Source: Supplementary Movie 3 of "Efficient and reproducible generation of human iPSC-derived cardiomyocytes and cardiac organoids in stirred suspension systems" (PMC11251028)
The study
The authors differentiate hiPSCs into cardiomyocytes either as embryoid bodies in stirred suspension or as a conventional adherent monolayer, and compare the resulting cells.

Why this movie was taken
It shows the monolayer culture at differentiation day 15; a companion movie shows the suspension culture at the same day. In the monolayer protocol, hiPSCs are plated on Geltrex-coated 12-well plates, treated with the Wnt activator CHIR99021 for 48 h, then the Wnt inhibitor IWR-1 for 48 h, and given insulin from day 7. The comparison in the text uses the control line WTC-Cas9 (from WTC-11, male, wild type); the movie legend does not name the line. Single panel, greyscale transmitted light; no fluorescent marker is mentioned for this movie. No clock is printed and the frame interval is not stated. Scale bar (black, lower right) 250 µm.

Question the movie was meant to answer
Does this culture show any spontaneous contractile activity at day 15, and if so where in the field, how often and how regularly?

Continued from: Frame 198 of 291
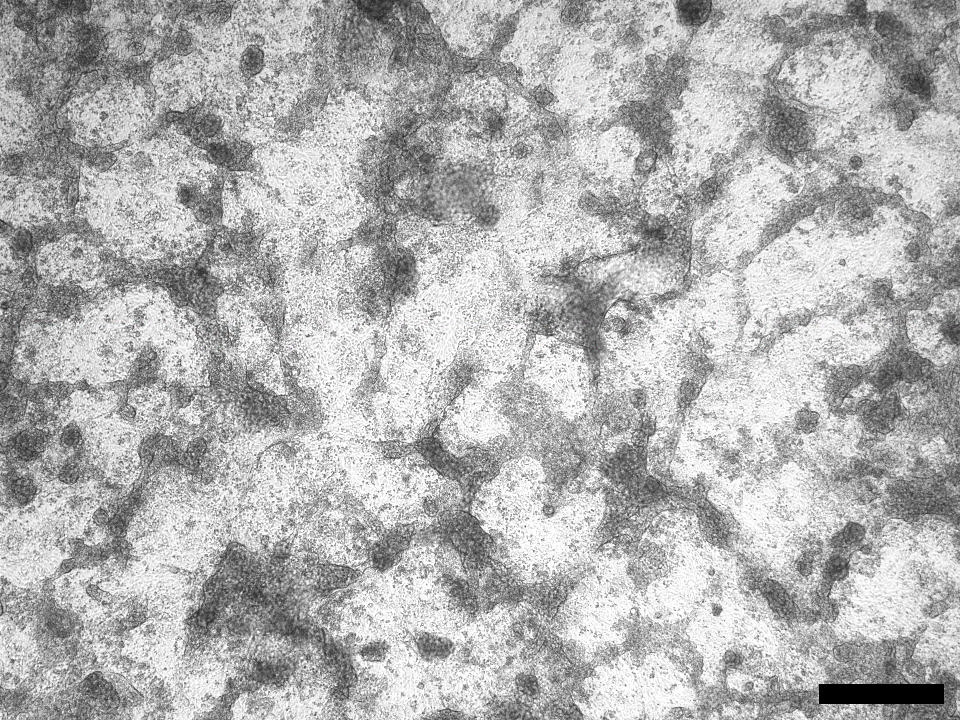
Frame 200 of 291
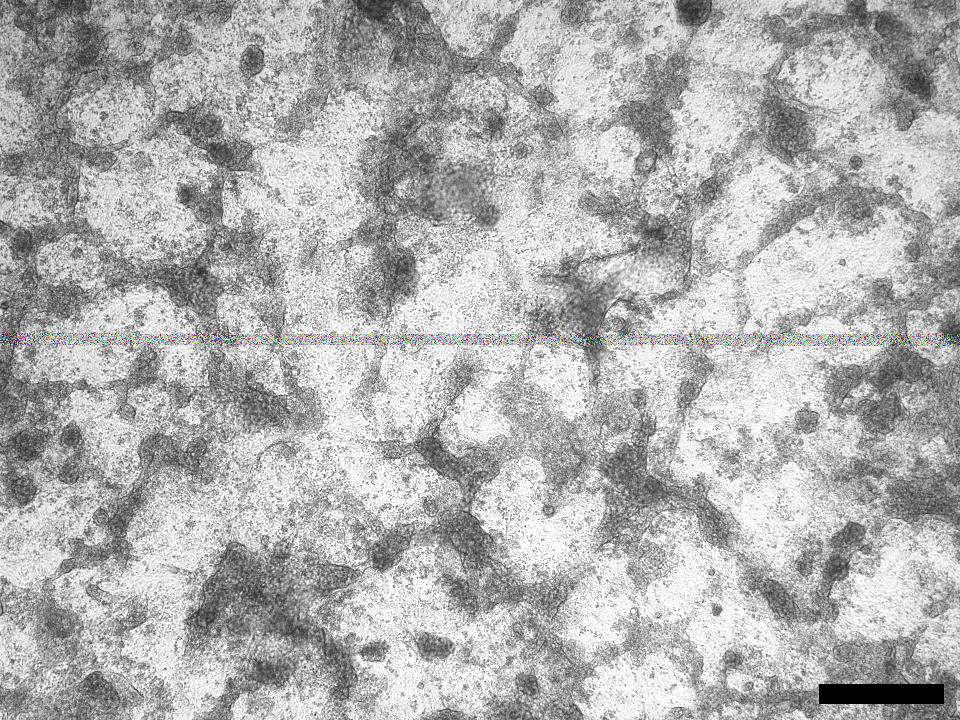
The outer cords are relaxing while the central group rests. Frame 199 repeats the image before it, and by frame 200 the outer cords have lost part of their shortening, from about 1.4 µm to 0.6 to 1 µm. The small cord beside them has almost returned. The patch, upper clump, curved cord and branched cord are near rest, and the corner clump holds a small contraction of about 0.5 µm.

The drop is larger than one normal step of relaxation, so images may still be missing and its speed cannot be used. Noise hides a strip across the lower end of the lifted cord, but this is a recording fault, and the cord's other parts show no beat. Contraction limited to the outer tissue again shows that it is not driven one-for-one by the centre.

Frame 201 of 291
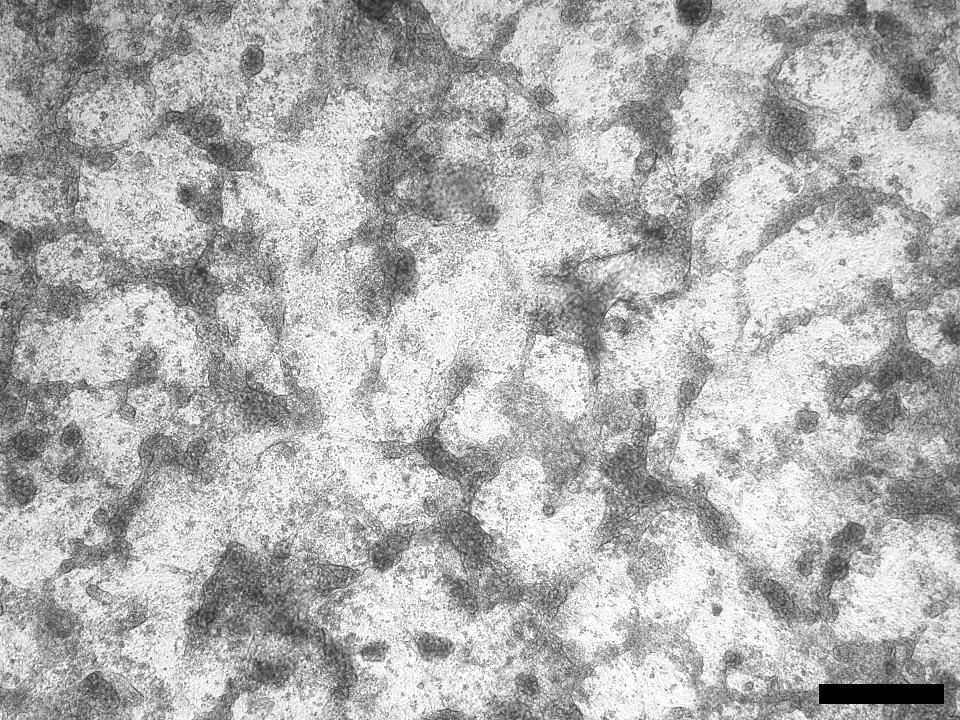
The outer cords remain partly contracted and the central group remains at rest. This frame repeats the previous image without its noise, so it adds no time and nothing about the speed of relaxation.

It does let the hidden strip be judged. The lower end of the lifted cord runs unbroken through it and is at its resting position, while the outer cords are still displaced by 0.6 to 1 µm. The difference confirms that the resting centre is between beats at a moment when other cardiomyocytes are still holding force.

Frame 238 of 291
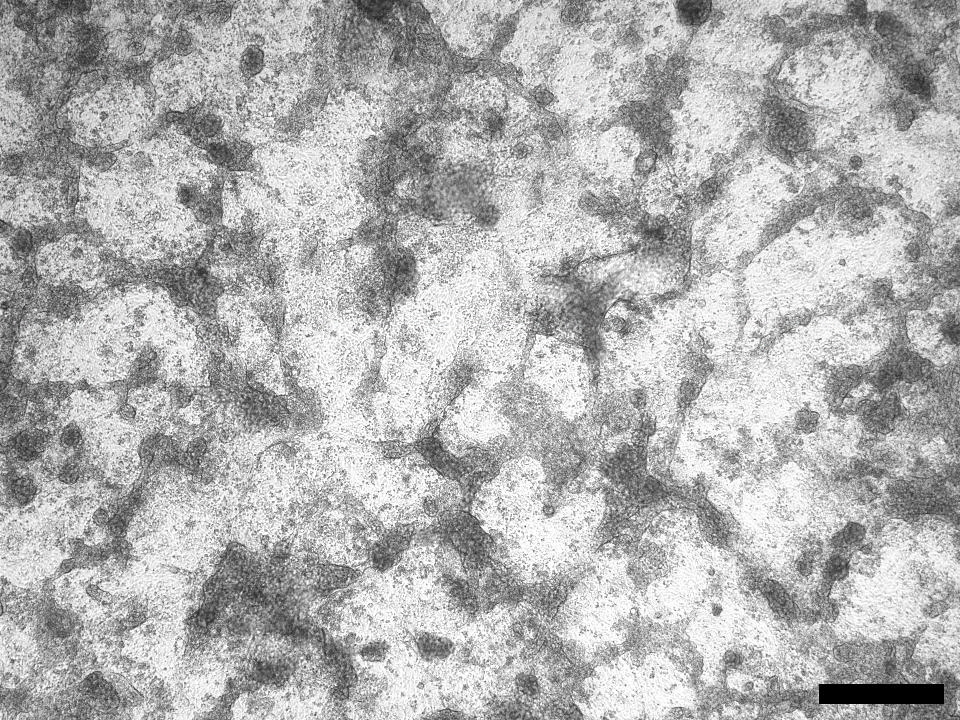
After a long pause the central group beats again. The outer cords finish relaxing by about frame 210. The curved cord, drawn briefly by its far end, starts at about 220 and is followed by the branched cord and lower clump near 222 to 224, the edge clump at 228, the strand and lifted cord at 229 and the patch at 231. The patch last started about 41 frames earlier, against the 20 to 28 frames between most of its beats. A similar pause followed its first beat.

Such pauses are shorter than two ordinary intervals, so a simple dropped beat does not fit exactly. A pacemaker that resets, a shifted entry point or gradual conduction failure could explain them. The far end of the curved cord does not pause, so the slowing is local and not a general change such as cooling. The outer cords start at about 232 and are contracted at the end. Images are repeated between 201 and 209 and from 234 to 237, so beat lengths there are unreliable.

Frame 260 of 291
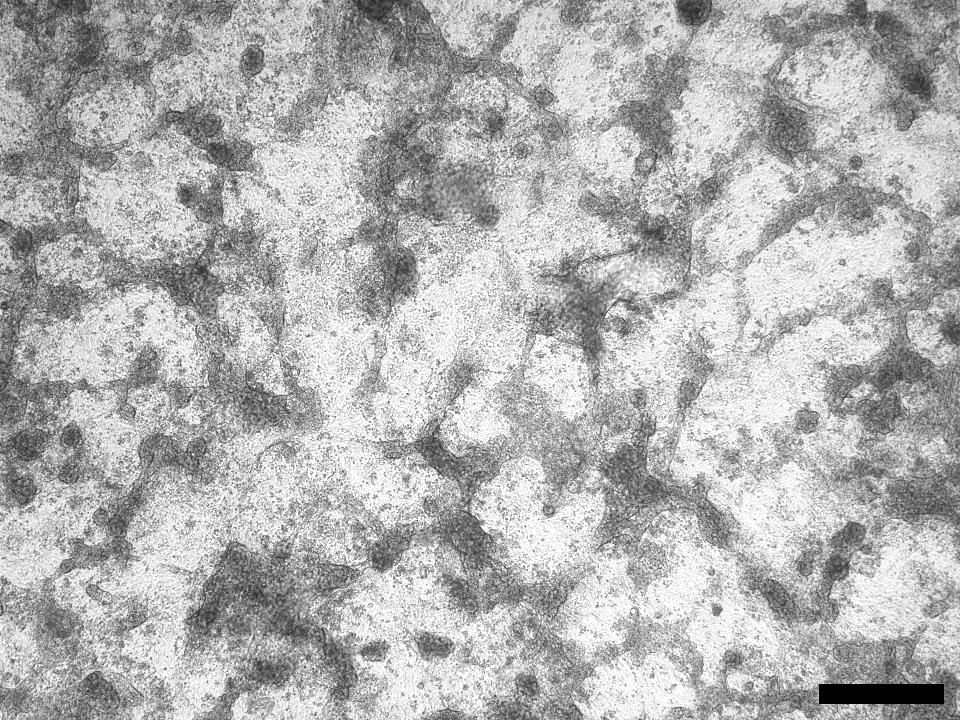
The central group returns to its shorter interval, about 24 frames after its last beat. The lifted cord, patch and outer cords recoil by about frame 243. The curved cord then starts at 249, the edge clump at 251, the strand and lifted cord at 254 to 255 and the patch at 256. At frame 260 the patch and branched cord are displaced about 1.4 µm and the lifted cord about 0.8 µm, while the outer cords rest.

Attachment helps explain why strong activity looks so subtle. Cardiomyocytes held along their length to Geltrex on stiff plastic work almost isometrically, so their force produces little shortening. The large movements lie in thick or probably lifted tissue, which is less restrained. Movement is therefore a poor measure of force, and a still area could contain beating cells whose shortening is below about 0.3 µm.

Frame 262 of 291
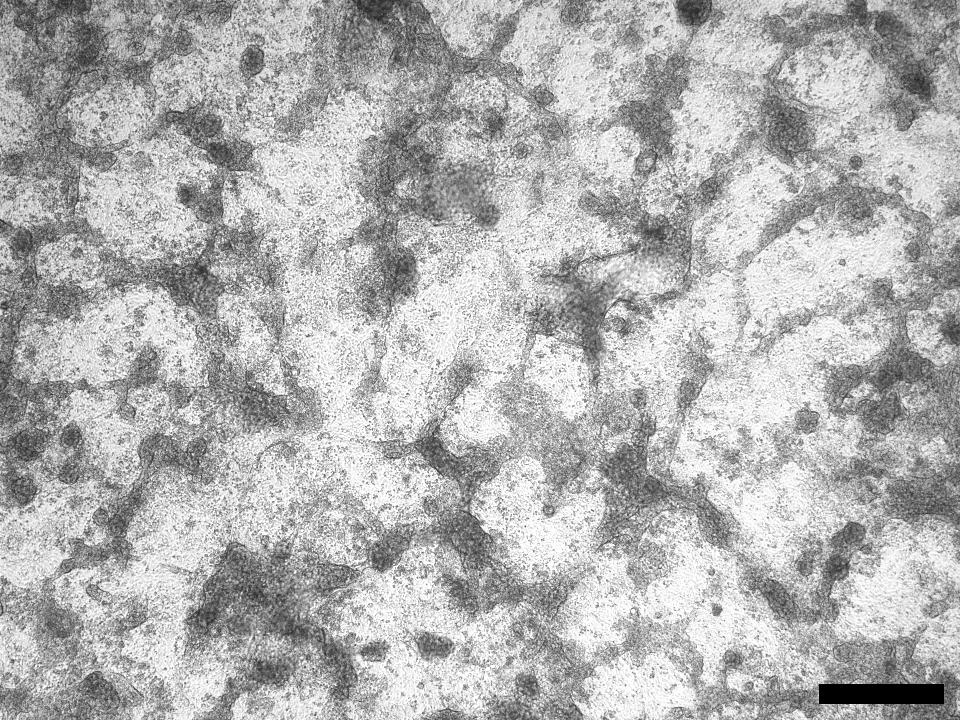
The central group relaxes while the branched cord stays at its peak. Frame 261 repeats the previous image with a strip of noise. By frame 262 the patch has eased from about 1.4 to 1.1 µm and the lifted cord from about 0.8 to 0.6 µm, whereas the branched cord holds about 1.5 µm and the lower clump about 0.9 µm. The far end of the curved cord is beginning its next contraction.

The long arched cord on the other side of the upper clump does not move measurably. It may consist of non-muscle cells, contain silent cardiomyocytes or be too firmly attached to shorten. Thickness alone therefore does not identify beating muscle here, since some thick cords contract and others do not.

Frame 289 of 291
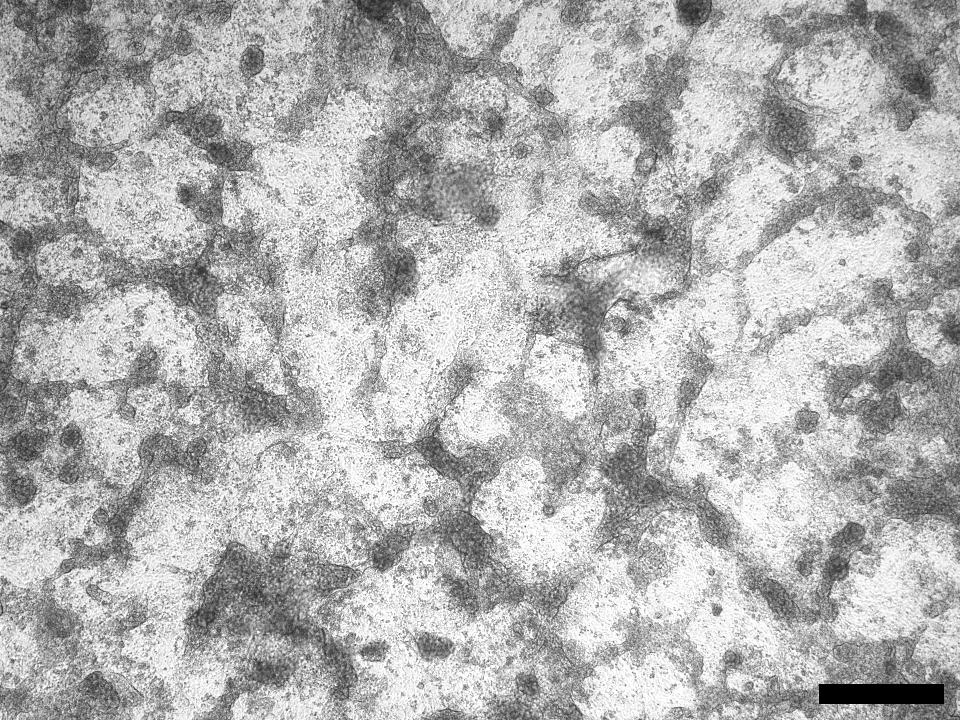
The central group contracts in the reversed order once more, in a stretch with almost no repeated images. The edge clump starts at about frame 275, the patch at 281, the upper clump at 283, the lifted cord and strand at 284 to 286, and the curved cord at 289. In the opposite order the curved cord starts first and the patch last. The lifted cord again moves less, about 1 µm, without its first pull toward the upper clump.

The reversal is therefore real and not a product of the recording. At least two sites probably compete to drive this group, and whichever fires first sets the direction. The corner clump and the far end of the curved cord remain regular at 22 to 23 frames. As the interval ends the outer cords are starting, about 55 frames after their last beat. The culture thus has many beating sites without one common pacemaker; its frame interval is unknown, so rates per minute cannot be given.

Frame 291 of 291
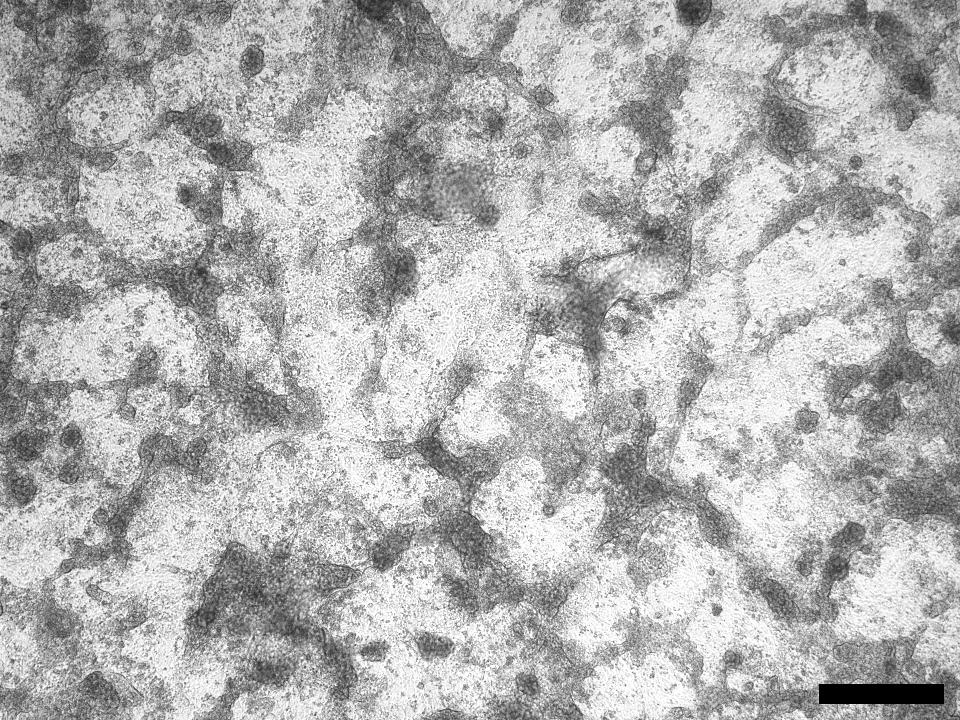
The recording ends with contractions still starting. Over these two steps the outer cords rise from about 0.6 to 1.2 µm, the branched cord from almost nothing to about 0.9 µm, and a small clump below it from 0.2 to 1.3 µm. The curved cord moves toward the lifted cord, while the lifted cord and strand relax and the patch is almost at rest.

Muscle within one field is therefore at rest, shortening and recoiling at the same moment. This is the final evidence that the culture contracts spontaneously but asynchronously. The movie identifies functional cardiomyocytes by their movement; it does not give their number, because still tissue may be non-muscle, silent or too firmly attached. Calcium imaging with troponin T and connexin 43 staining would separate these and show where coupling fails.

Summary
Human iPSC cardiac differentiation uses a Wnt pulse to push cells toward mesoderm, then Wnt inhibition to let progenitors become cardiomyocytes. In other work, such immature cardiomyocytes fire spontaneously. Calcium entry and sarcoplasmic reticulum release then drive sarcomere shortening, and gap junctions carry each action potential through connected muscle.

In this movie, the day 15 culture forms a branching network of thick cords and clumps separated by thinner cell layers (frame 1). Many of these contract and recoil by about 0.6 to 2.5 µm, each twitch lasting about 4 to 8 frames at half height. The lifted-looking cord, its strand, the upper clump, the curved cord and a thick patch beat as a loosely linked group (peaks near frames 13, 53, 77, 168, 193, 232 and 260). The branched cord with the lower clump, the outer cords, the far end of the curved cord and a corner clump follow other timings. At frame 291 some muscle is relaxing while other muscle is shortening. The movements are so small that the resting layout looks unchanged to the eye.

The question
Yes, the culture beats spontaneously, at many sites spread over roughly a quarter to a third of the field, but without a common rhythm. The far end of the curved cord is regular, with 13 beats 21.6 to 23.6 frames apart, and the corner clump is similar. The patch beats 11 times, mostly 20 to 28 frames apart with two pauses of about 40. The lifted cord beats 10 times at 25 to 43 frames, the branched cord 10 times at 20 to 36, and the outer cords 7 times at 32 to 62. The frame interval is unknown. If it were 1/25 to 1/30 s, the regular sites would beat about 65 to 80 times a minute. The recording repeats 45 of its 291 frames and steps abruptly near 95, 128, 131, 198 and 232, so timings there are uncertain by several frames. Still tissue may be non-muscle, silent or too firmly attached, and one field does not represent the whole culture.

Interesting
First, the central group can be activated in either direction. Excitation usually seems to run from the curved cord through the strand to the patch (67.6 to 74.7), but sometimes the patch leads (280.6 to 289.4). This reversal is clear in mechanical timing; competing pacemakers are a likely but unproven cause. Voltage or calcium imaging would test it.

Second, the patch contracts near frame 147 while the lifted cord barely moves. Conduction block is the best explanation (moderate confidence). The delays across about 0.7 mm are as long as a twitch, which suggests weak coupling. In uniform hiPSC-cardiomyocyte sheets 44 to 66 days old, paced conduction reached about 0.2 m/s (PMC7511828), and fibroblast bridges slow conduction and let synchrony lapse (PMC3123623). Connexin 43, troponin T and vimentin staining, with pacing, would test this.

Third, thickness does not predict beating: the long arched cord stays still while nearby cords contract. It may be stromal, silent or held isometrically, and my confidence in any one is low. Staining after calcium imaging of the same field would distinguish them.

